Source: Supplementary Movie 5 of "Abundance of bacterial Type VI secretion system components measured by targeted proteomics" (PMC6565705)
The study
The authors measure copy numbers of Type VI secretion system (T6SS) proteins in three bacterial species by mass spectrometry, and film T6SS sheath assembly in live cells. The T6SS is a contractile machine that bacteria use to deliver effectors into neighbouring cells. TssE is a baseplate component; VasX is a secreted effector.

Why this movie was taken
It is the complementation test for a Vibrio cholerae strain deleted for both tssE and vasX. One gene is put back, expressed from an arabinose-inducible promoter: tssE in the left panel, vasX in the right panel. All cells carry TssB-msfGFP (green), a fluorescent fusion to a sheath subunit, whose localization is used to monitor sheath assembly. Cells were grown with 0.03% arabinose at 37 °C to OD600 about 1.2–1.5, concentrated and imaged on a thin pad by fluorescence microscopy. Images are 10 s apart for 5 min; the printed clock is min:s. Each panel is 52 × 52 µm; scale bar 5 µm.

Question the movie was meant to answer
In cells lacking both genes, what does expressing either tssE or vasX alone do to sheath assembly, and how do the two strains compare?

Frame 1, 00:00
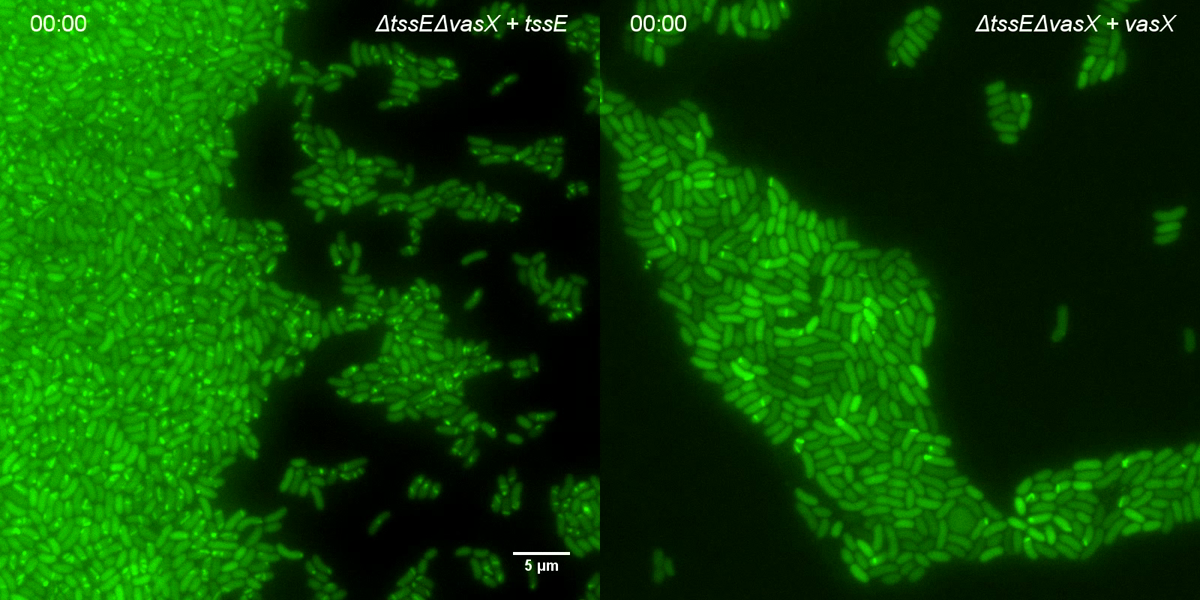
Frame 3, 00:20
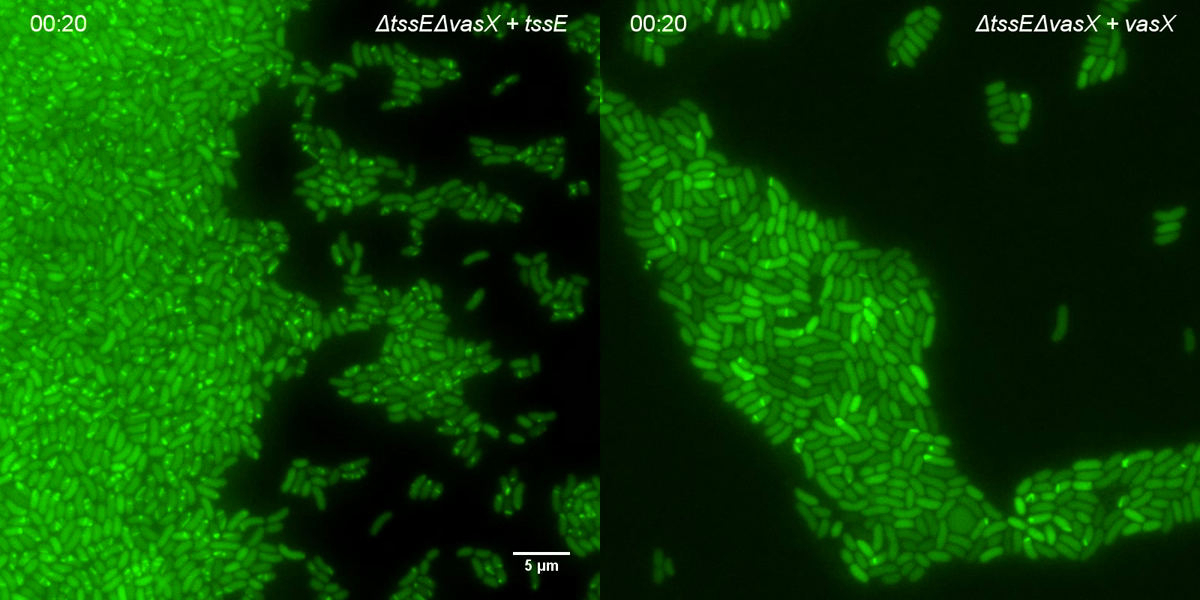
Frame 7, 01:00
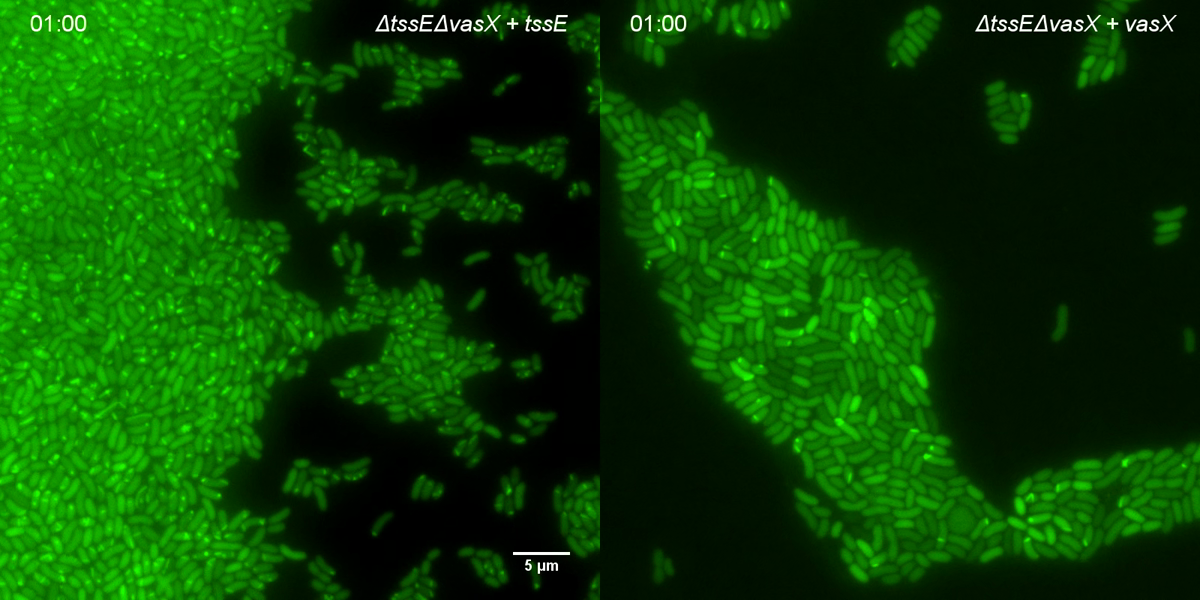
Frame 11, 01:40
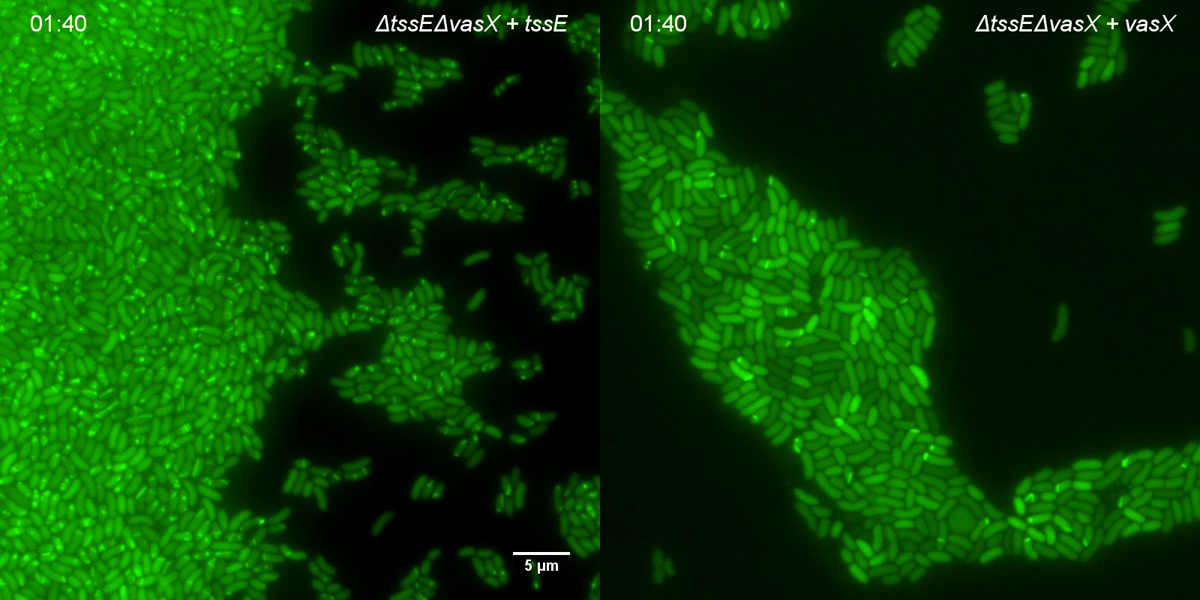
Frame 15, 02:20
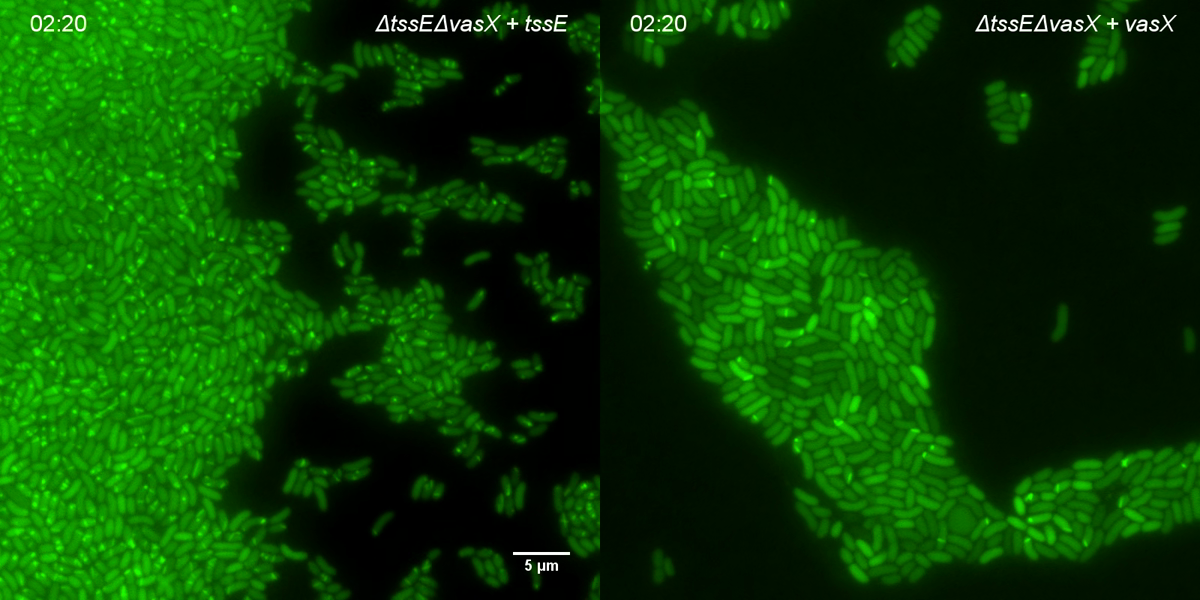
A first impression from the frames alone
Sheaths built without TssE can wait minutes and then still turn compact and disappear. The frames show TssB bars unchanged from 00:00 that become compact and brighter at 02:50 or 03:50, then fade over about 40 to 60 s. That order matches contraction followed by ClpV dismantling, known from other work. The dismantling time resembles that of the tssE-restored cells, whereas the wait is two to four minutes. If this holds, TssE loss slows firing as well as initiation, while recycling stays roughly normal. An alternative is survivorship: where starts are rare, long-lived sheaths dominate the starting image. Aggregates that break up by chance are also possible.

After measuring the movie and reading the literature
Sheaths built without TssE can wait minutes
In cholera bacteria lacking the baseplate protein TssE, six secretion sheaths present at the start sat unchanged for over two and a half minutes, then abruptly changed shape or brightness and vanished within about a minute; whether the missing TssE causes the wait is likely but not proven.

What is missing comes first. To show that losing TssE slows firing, one needs waits timed from birth with and without TssE, a ClpV label, a control without TssC, and repeat fields. I have none of these in matched form. I also did not time dismantling in cells with TssE, so the claim that recycling stays normal is untested.

What is seen is solid but limited. The type VI secretion sheath is a spring that grows across the cell, waits, contracts and is dismantled. In the vasX-restored panel, six starting sheaths sat unchanged for at least 160 s, then changed abruptly and vanished over roughly 30-50 s. Shape was measured in five sheaths: one halved cleanly, from about 0.68 to 0.35 um with a doubled peak; two shortened partly and brightened; two were not clean. Drift, saturation and bleaching do not explain this.

Survivorship was the first reader's rival. Of nine births that could be followed, seven waited at least about 120 s and two fired within 20-30 s. So long waits are real from birth in this strain, in a mixed population.

Comparison between strains used the rate at which isolated foci first change, with pasted static sheaths as a control. It was 0.15 per minute with vasX restored and 1.19 with tssE restored, against at most 0.09 for static controls. This movie swaps two genes. Deleting tssE alone lowered the rate from 0.45 to 0.16 at OD 1.5 (n=63 mutant foci) and from 1.08 to 0.28 at OD 0.6 (n=12). Deleting vasX raised it, from 0.45 to 1.20 and from 1.08 to 1.66, so VasX probably shares the effect.

Several measurements go against the reading. An automatic birth cohort in the tssE mutant, n=10, gave short waits; the strips suggest it mostly caught contractions, but it leaves no usable cohort. The mutant at OD 0.6 overlaps little but lies close to wild type at OD 1.5. Cells with TssE also hold some sheaths for minutes. Foci with TssE include contracted ones, inflating their rate.

The source paper counts structures per cell and reports residual assembly, not waits. The nearest paper opened gives wild-type waits averaging 50 s and reaching 220 s, and polymerisation speed without TssE; I found no wait for that mutant. Another reports no contractile sheaths in it. Two likely sources were unavailable.

Verdict: observation confirmed; the slower-firing interpretation is partly supported, about 55%, in one field per strain.

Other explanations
1. Survivorship/length bias (main cause about 25%). For: 2 of 9 births fired fast; stock foci favour slow ones; dtssE alone has no usable birth cohort. Against: 7 of 9 births in the vasX-restored strain waited at least about 120 s.
2. VasX sets the wait (contributor about 60%, whole cause 15%). For: dvasX faster than WT at both ODs (1.20 vs 0.45; 1.66 vs 1.08), vasX plasmid-expressed in the slow strain. Against: dtssE vs WT differ with native vasX.
3. Contracted foci inflate the TssE+ rates (about 30% that this removes most of the WT/dtssE gap at OD1.5). Not tested.
4. Aggregates breaking up by chance (about 8% for the named sheaths). For: no ClpV or TssC control; some dots (49,261) never change; only one clean halving. Against: abrupt change within one 10 s frame, brightening in three of five measured, no births in the double mutant.
5. Crowding/tracking (about 5%). Static spike-ins changed at no more than 0.09/min with isolated matching. The earlier unmatched spike-in did lose many in WT OD1.5 (0.47 left at 2 min).
6. Field, slide or physiological differences (about 15%). One field each; not controlled.

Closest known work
Nearest opened: PMC6745524 (V. cholerae TssA/TagA, EMBO J 2019). Same: WT sheaths wait extended, mean 50 s and up to 220 s, n=150; residual dtssE sheaths with polymerisation speed (48 vs 23 nm/s). Left as new: a waiting time, and contraction after it, in sheaths lacking TssE; none found in the passages read.
PMC7545191 (opened by passages): states no MC-BP mutant, dtssE included, showed contractile sheath-tube assembly; these movies appear to disagree.
PMC5797969 (opened by passages): dtssE lowers assembly 140-fold; no dtssE wait found.
PMC4632598 (opened by passages): assembly 20-30 s, contraction to about half, dismantling over tens of seconds.
PMC5511345 (opened by passages): contraction to 48.7% of length.
PMC5813253, PMC8668125 (opened by passages): baseplate structure; effector-baseplate binding.
PMC4604203 (abstract only).
Not found in the open collection: Vettiger and Basler 2016 and Basler 2012, the papers most likely to hold dtssE timing; novelty is provisional.

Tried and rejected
- Automatic birth cohorts: dtssE OD1.5 n=10 gave short waits, against the claim; dtssE OD0.6 n=3 gave long waits. Neither used, because strips show many hits are contractions of old sheaths. vasX-restored n=20 gave median 120-220 s with the same contamination (0.69-0.73 unchanged at 30 s).
- Automatic TssE+ birth cohorts gave medians 40-50 s (tssE-restored), 40-60 s (WT OD1.5), 30 s (WT OD0.6); not used, moving sheaths are mixed in.
- Simple persistence: 0.51 at 2 min in WT OD1.5 versus 0.38 in dtssE OD0.6, against the claim across growth stages; contaminated by crowding and cell bodies.
- Unmatched spike-in lost many static sheaths in WT OD1.5; replaced by the isolated, brightness-matched one.
- Length measurement did not show clean halving in 4 of 5.
- Some vasX-panel foci are bright cells (254,569), lowering its rate; some automatic changes are spurious (320,375) or births (438,535), raising it.
- A check failed on a function argument. Movie 6 not scored.

